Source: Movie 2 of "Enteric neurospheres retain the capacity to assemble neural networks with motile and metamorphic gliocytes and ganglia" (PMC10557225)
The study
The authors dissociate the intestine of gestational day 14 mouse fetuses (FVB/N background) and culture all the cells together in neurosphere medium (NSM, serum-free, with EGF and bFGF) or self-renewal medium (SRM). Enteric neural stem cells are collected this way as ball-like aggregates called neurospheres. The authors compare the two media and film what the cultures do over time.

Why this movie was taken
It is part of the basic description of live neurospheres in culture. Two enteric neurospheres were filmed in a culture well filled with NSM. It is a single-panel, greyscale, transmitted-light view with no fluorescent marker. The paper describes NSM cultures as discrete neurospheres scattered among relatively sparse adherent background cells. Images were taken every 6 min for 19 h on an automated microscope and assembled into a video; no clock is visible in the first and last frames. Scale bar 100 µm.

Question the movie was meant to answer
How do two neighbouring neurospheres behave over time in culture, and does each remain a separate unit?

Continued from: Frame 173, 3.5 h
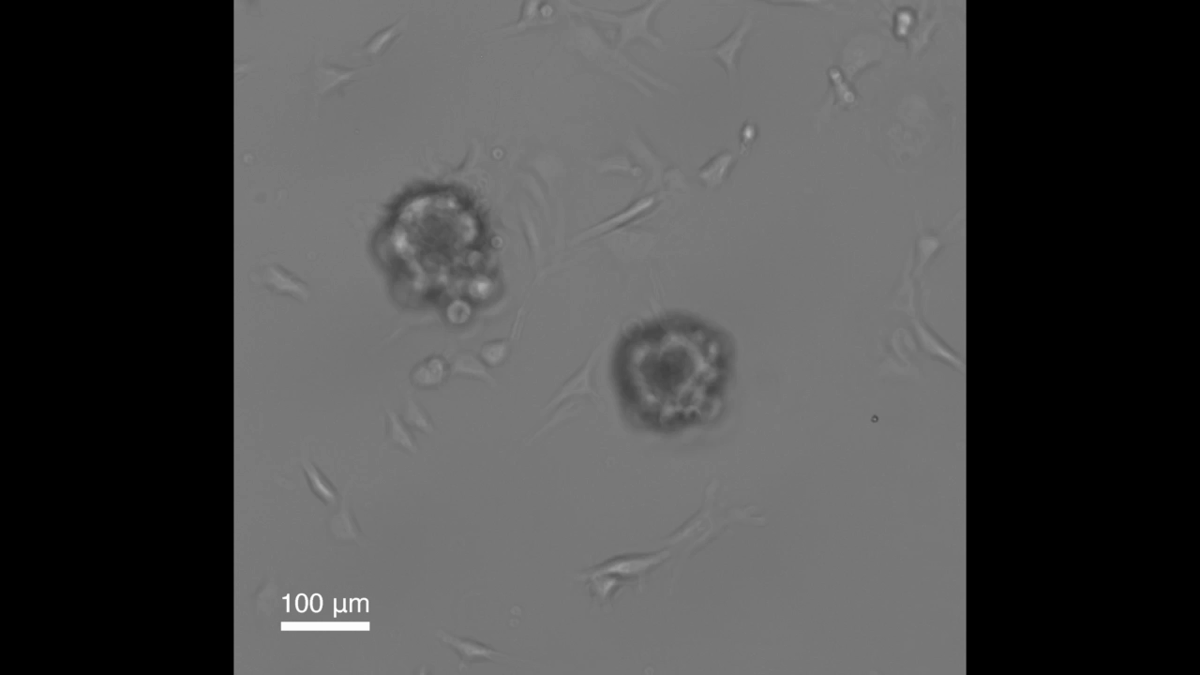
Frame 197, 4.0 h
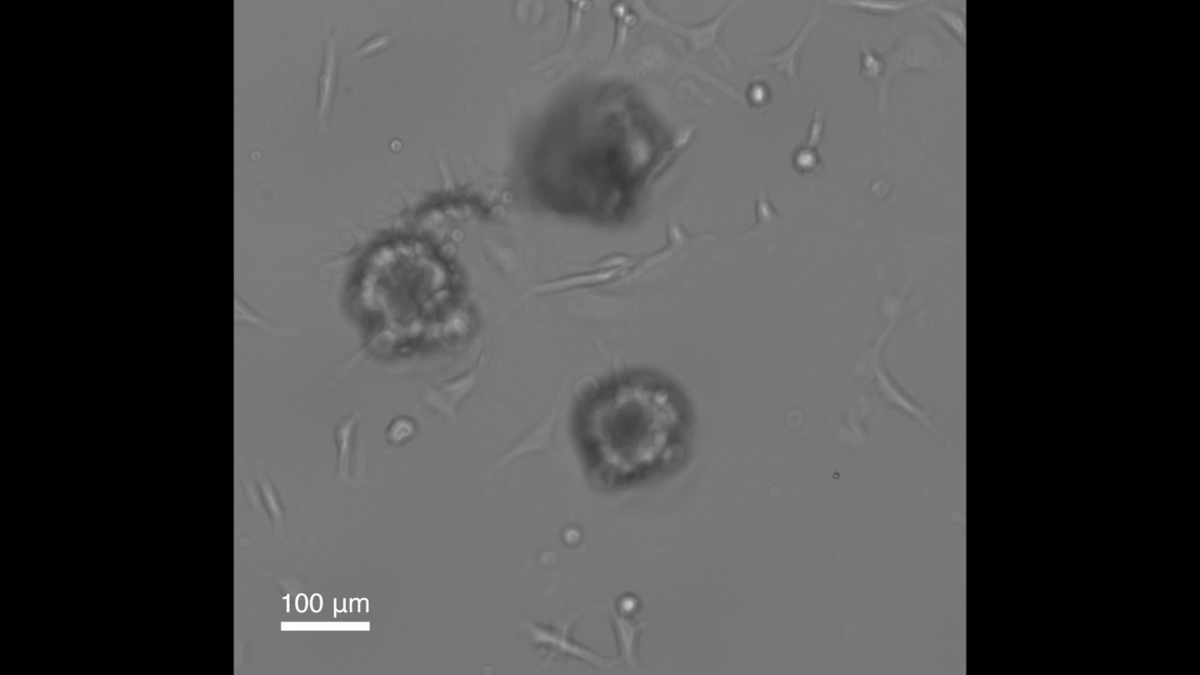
The compact sphere is probing its surroundings again while tidying its outline. Fine processes radiate from its upper rim by 3.9 h, and another reaches the lawn from its lower side at 4.0 h, so the retraction I inferred at 3.5 h was partial or has reversed. Its lower rim cell persists to 3.9 h but no longer stands out at 4.0 h. Cadherin adhesion and cortical tension may have drawn it in, though rolling or detachment is possible. The spiky arc above the sphere is probably a stitching duplicate of its own rim, not a bud, since a small neighbouring cell is doubled with it.

The other sphere remains a dense ball; its side bulge, clearest around 3.8 h, is now less prominent. Below the compact sphere, the granular lawn cell rounds into a compact, refractile cell, consistent with detachment, mitosis or death.

Floating aggregates again come and go without fusion, and another now overlies the lawn nearby. The original spheres remain separate, their centres still about 300 µm apart, so the compact sphere has barely advanced in this half hour.

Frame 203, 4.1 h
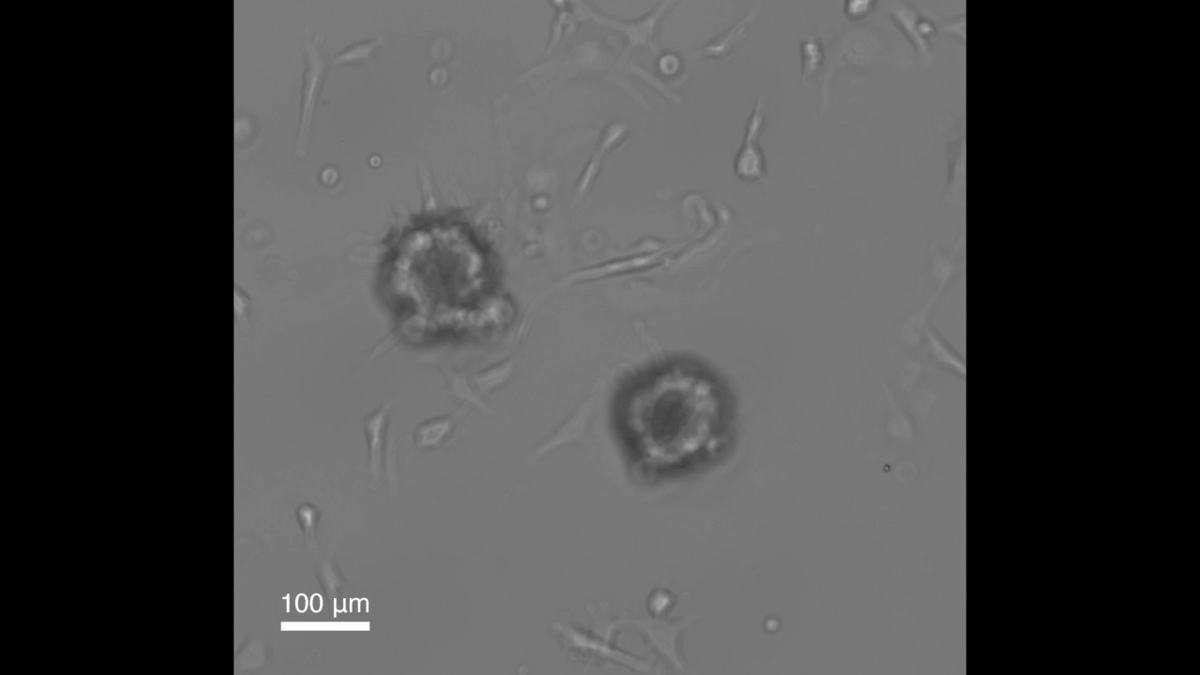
The compact sphere keeps its hold on the lawn as one unit: fine processes still radiate from its upper rim, and another reaches the substrate from its lower side. The spiky arc is gone and the rim is complete, supporting a stitching duplicate. A cluster of rounded cells now protrudes more at the lower rim, so the smoothing I inferred at 4.0 h was incomplete; weak cortical tension or slight rolling could expose it.

The other sphere remains a dense ball, with fine processes about 40 µm long toward the gap, probably probing rather than pulling.

Below the compact sphere, the refractile lawn cell has respread into an angular shape, arguing against death; no daughter pair appears, so division is unsupported. A second round-bodied cell has also flattened, while a spindle cell has partly rounded.

The floating aggregate has left without fusion, exposing an intact elongated cell. The original spheres remain separate, centres about 300 µm apart.

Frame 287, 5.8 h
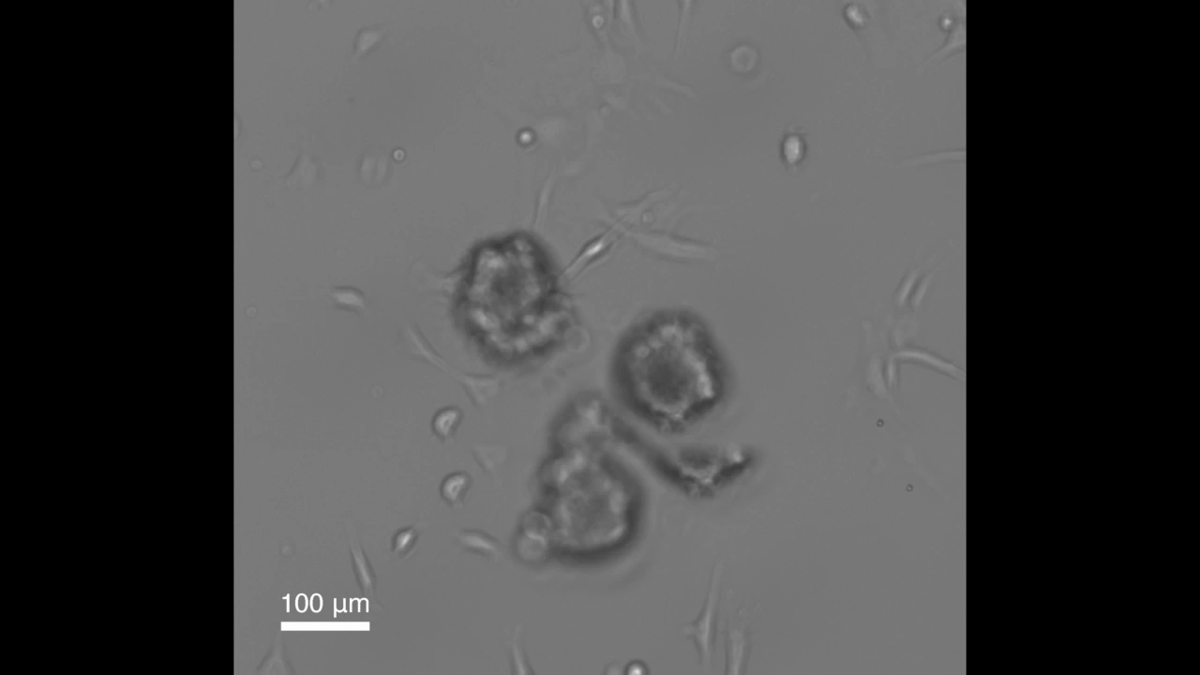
The compact sphere is now crossing the lawn as a cohesive unit, toward its neighbour. The distance between centres falls from about 300 µm to 230 µm by 5.7 h, mostly after 4.4 h and in uneven steps. Unlike earlier stitching shifts, this is real movement: the compact sphere also closes on the spindle cell in the gap and advances about 50 µm between 4.2 and 5.1 h relative to a fixed speck on the dish, while its neighbour stays almost fixed. By 5.0 h its leading rim reaches that cell's process, and the two still meet at 5.8 h. The spindle cell may be pulling or offering a track, while processes on the sphere's trailing side look like tethers. Rim protrusions and actomyosin traction are alternatives.

The rounded cells bulging at 4.4 h become less prominent, fitting reintegration or rolling; a separate bright cell beneath at 4.6 h could have been shed.

Visiting aggregates still do not fuse with either sphere. The lobed, necked one at 5.8 h may be several aggregates stuck together. The flat-edged strip beside it is a stitching duplicate of the neighbour's lower rim, so the tighter spacing at 5.8 h, about 200 µm, is at least partly artefact. The original spheres remain separate.

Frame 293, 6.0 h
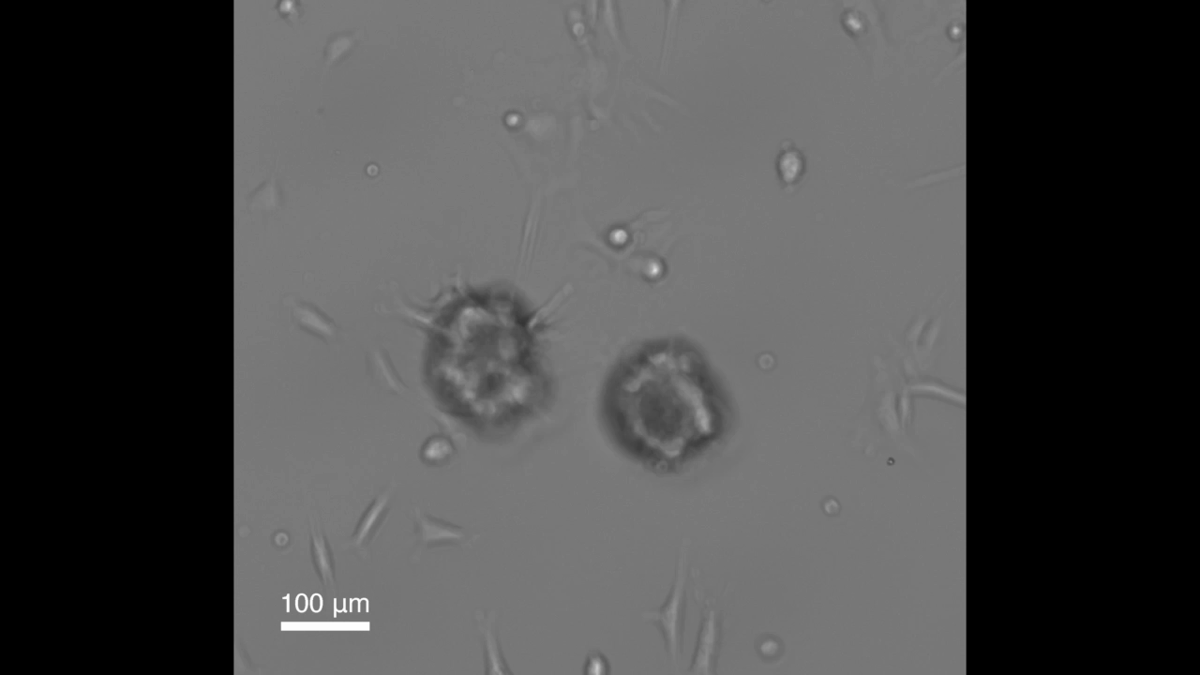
The compact sphere has broken its contact with the spindle cell in the gap and shifted about 50 µm away from that side, as one body. Nearby lawn cells on its flank did not move with it, so this is more than stitching. Thicker processes now radiate from the side it left, like tethers stretched by the moving body; one short, straight process still points to the lost contact and could be a remnant of it. If the spindle cell was pulling before, it no longer is.

In the gap, two bright round cells replace the spindle cell and its flattened neighbour, with fine fibres left around them. Both may have rounded up and retracted, or the pair may be recent daughters; no division was seen.

The lobed aggregate has left without fusing. The neighbour keeps its place, and the spheres remain separate, centres about 215 µm apart. The shift carried the compact sphere sideways until it lies almost level with its neighbour, so losing the spindle cell redirected its path without driving it back.

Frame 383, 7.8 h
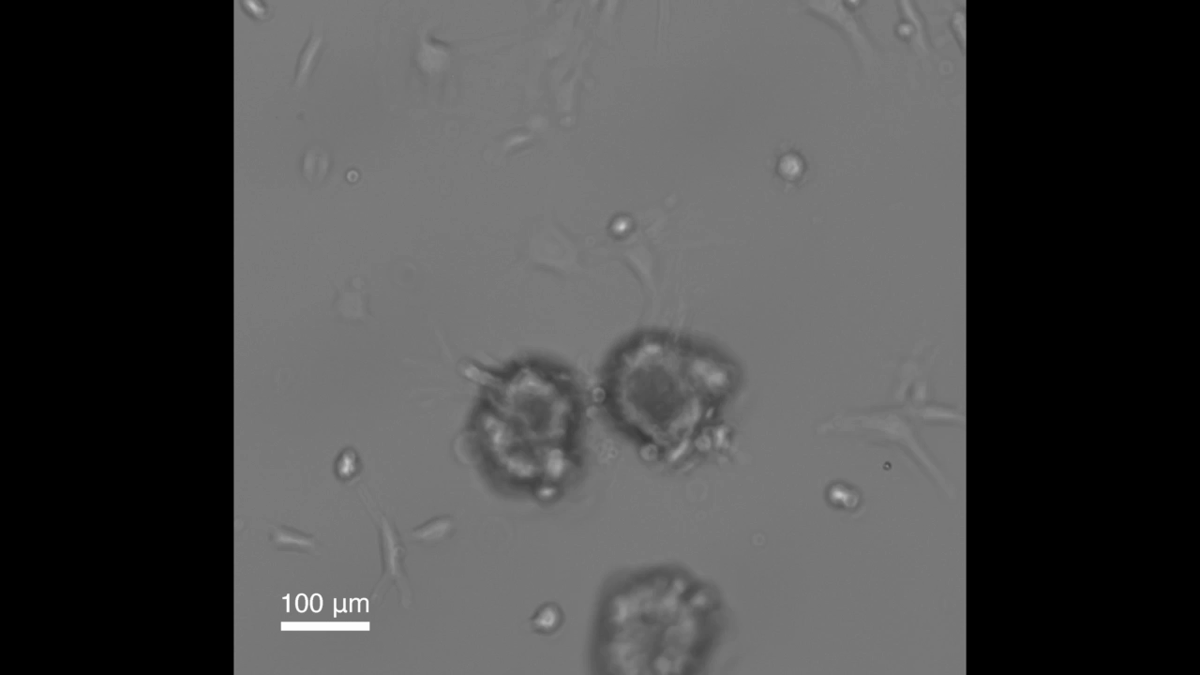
The compact sphere keeps approaching its neighbour and now nearly touches it. It first slides about 45 µm farther alongside by 6.3 h, then closes in: centre spacing falls from about 215 to 160 µm and the rim gap to roughly 20 µm, while nearby lawn cells do not follow. Between 6.3 and 7.2 h, fine processes from the compact sphere reach into the gap toward the neighbour, so the one I called a remnant at 6.0 h may have been a probe. They could pull, but rim-cell traction could also drive the advance.

On the far side, a tether lengthens to over 150 µm by 7.5 h. By 7.8 h only a stub and a faint fibre remain, and the body has moved about 20–30 µm away from it within one image interval. This fits adhesion failure under tension followed by a modest recoil.

The neighbour extends processes above and below, and its far side now carries a bulge and loose round cells, from weaker cohesion, outward migration or shedding. A small round body lies in the gap, but no cellular bridge is evident. An aggregate that abuts the neighbour at 6.7 h leaves without fusing. The spheres remain separate.

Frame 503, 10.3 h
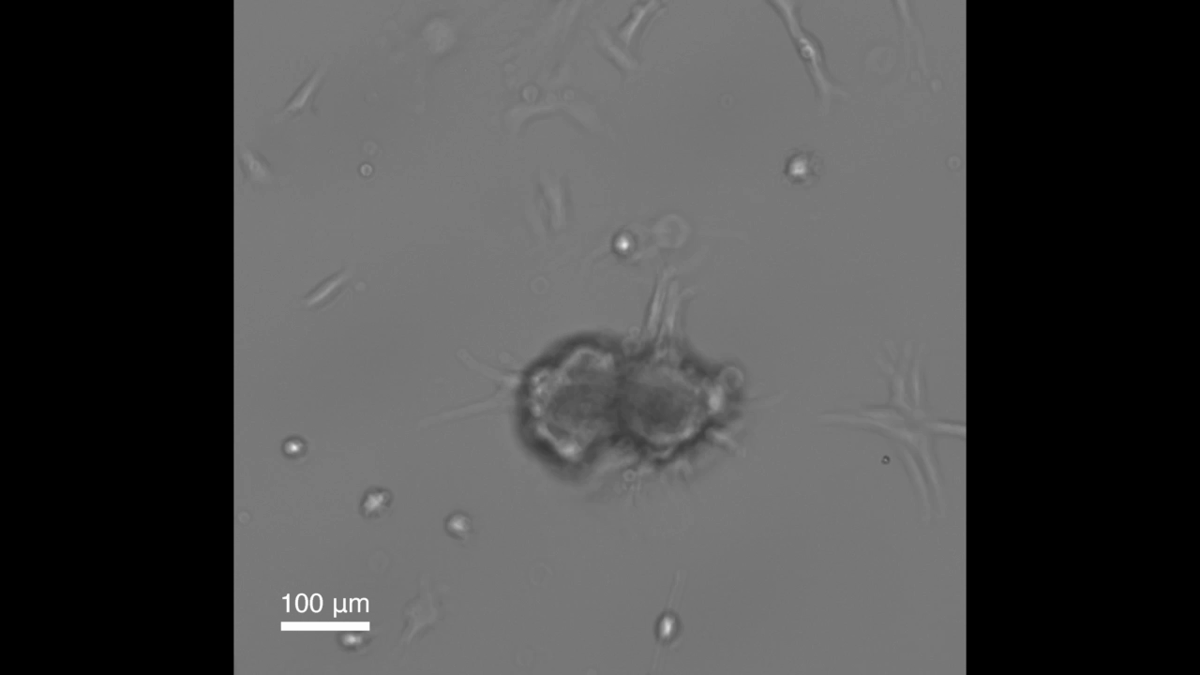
The two original spheres have met and are now fusing. The compact sphere closes the gap by 8.6 h, travelling most of the way while its neighbour stays nearly fixed relative to the lawn. The contact then widens: rim cells along the facing sides lose their separate bright border by 9.4 h, and the two cores abut across a broad interface. Centre spacing falls to about 100 µm. A faint seam and a notch on the lower side remain, so rounding into one ball is incomplete, and cell mixing cannot be judged without labels.

Cadherin adhesion probably zips the contact open while cortical tension shortens the pair, as in other coalescing cell aggregates. Partial overlap in projection could exaggerate this. Unlike the brief visitors, both spheres are anchored, which may give adhesion time to strengthen.

The compact sphere regrows trailing processes, about 110 µm long, and the neighbour sends up a thick bundle from 9.0 h; these could anchor the pair and resist its rounding.

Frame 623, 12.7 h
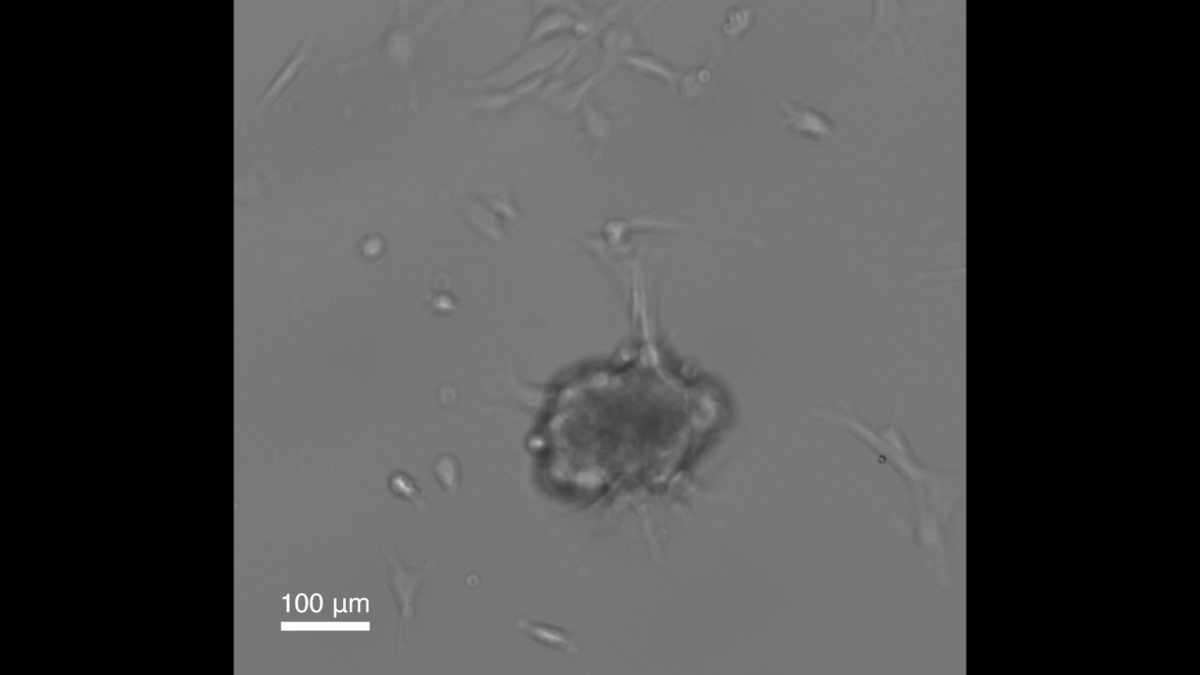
The two neurospheres have become one shared cell mass, and that mass is now rounding up. The seam is still visible at 10.7 h, fades by 11.1 h, and from 11.5 h a single dark core lies inside a largely continuous rim of cells. The pair shortens from about 255 to 230 µm and widens slightly, as expected if cadherin adhesion and cortical tension reduce exposed surface. The lower notch becomes shallower. Whether cells from the two founders intermix is unknown without labels; in other enteric neurospheres joined experimentally, the boundary between labelled and unlabelled cells had become diffuse after 96 h [PMC3553067].

A cell also leaves the mass for the lawn. The trailing process stays attached until 11.9 h; at 12.0 h a cell body bulges midway along it, by 12.1 h that body is a separate spindle cell with a gap behind it, and by 12.3 h a round cell lies at its place while only short processes remain on the rim. The trailing process was therefore, at least in part, an emigrating cell. Two bright round cells, one beside the far rim from 12.0 h and one near the base of the upper bundle, lie against the mass by 12.7 h, but nothing shows that they join it.

The upper bundle gathers into one strand about 130 µm long, reaching a lawn cell that has spread. It may be pulling there, which could slow complete rounding.

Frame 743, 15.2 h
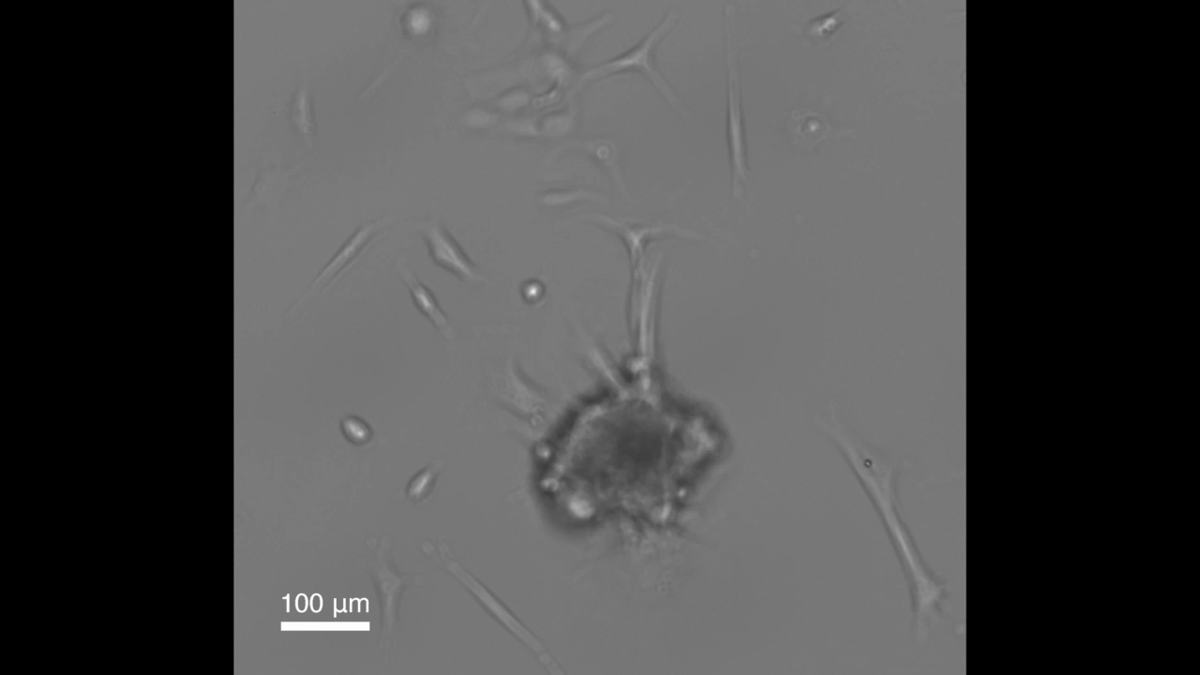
The fused mass stays a single unit, but its rounding has nearly stalled. It keeps one dark core and no seam returns, while its length remains about 225 to 230 µm and one end stays angular. Outward traction probably now balances cadherin adhesion and cortical tension. The upper strand lengthens to roughly 160 µm as the mass shifts away from its branched anchor. At 13.9 h a second, wavy strand appears beside it and is straight by 14.3 h, probably the anchoring cell elongating or another cell migrating along this track.

On one flank, the single round rim cell is joined by a pair of smaller round bodies between 13.1 and 13.2 h. Three stand in a row at 14.3 h, then they separate and become less prominent. Division, capture of a recently divided pair from the medium, or extrusion could explain this; no cleavage was seen. The round cell beside the strand's base stands outside the rim again from 13.3 h and well clear of the mass by 14.3 h, so it probably was not incorporated. New processes and a spreading cell beside the upper rim suggest outgrowth, while the lower process shortens. A visiting aggregate at 13.4 h leaves without fusing.

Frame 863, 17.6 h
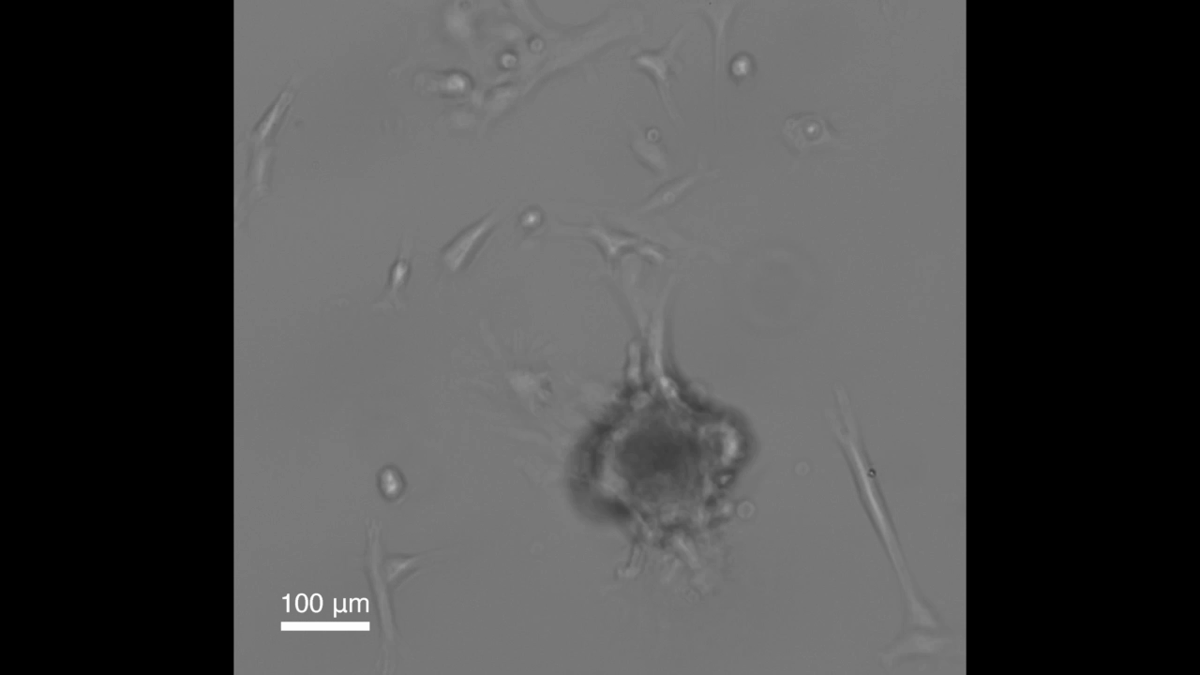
The fused mass tightens slightly and then holds as one unit, while its edge becomes more invasive. It shortens by about 10–15 µm, mostly by 16.0 h, as the flank facing the spreading cell retreats across the lawn. The bright rim cell low on that flank fades by 17.6 h, perhaps reincorporated or rolled from view. The stall I described at 15.2 h was therefore not complete, although outward traction probably still opposes cadherin adhesion and cortical tension.

The upper strands draw together by 16.4 h, then splay and thin near their anchor, where a compact stellate cell now stands out. The strand probably belonged at least partly to that cell, and its grip may be weakening; no clean break or recoil is seen. A shorter, thicker process rises beside it.

The nearby spreading cell forms a broad, fine-edged fan, with faint fibres between it and the mass. Below, fine processes give way to thicker, knobbly outgrowths, consistent with cells crawling out, though neurites or glial processes are possible without markers.

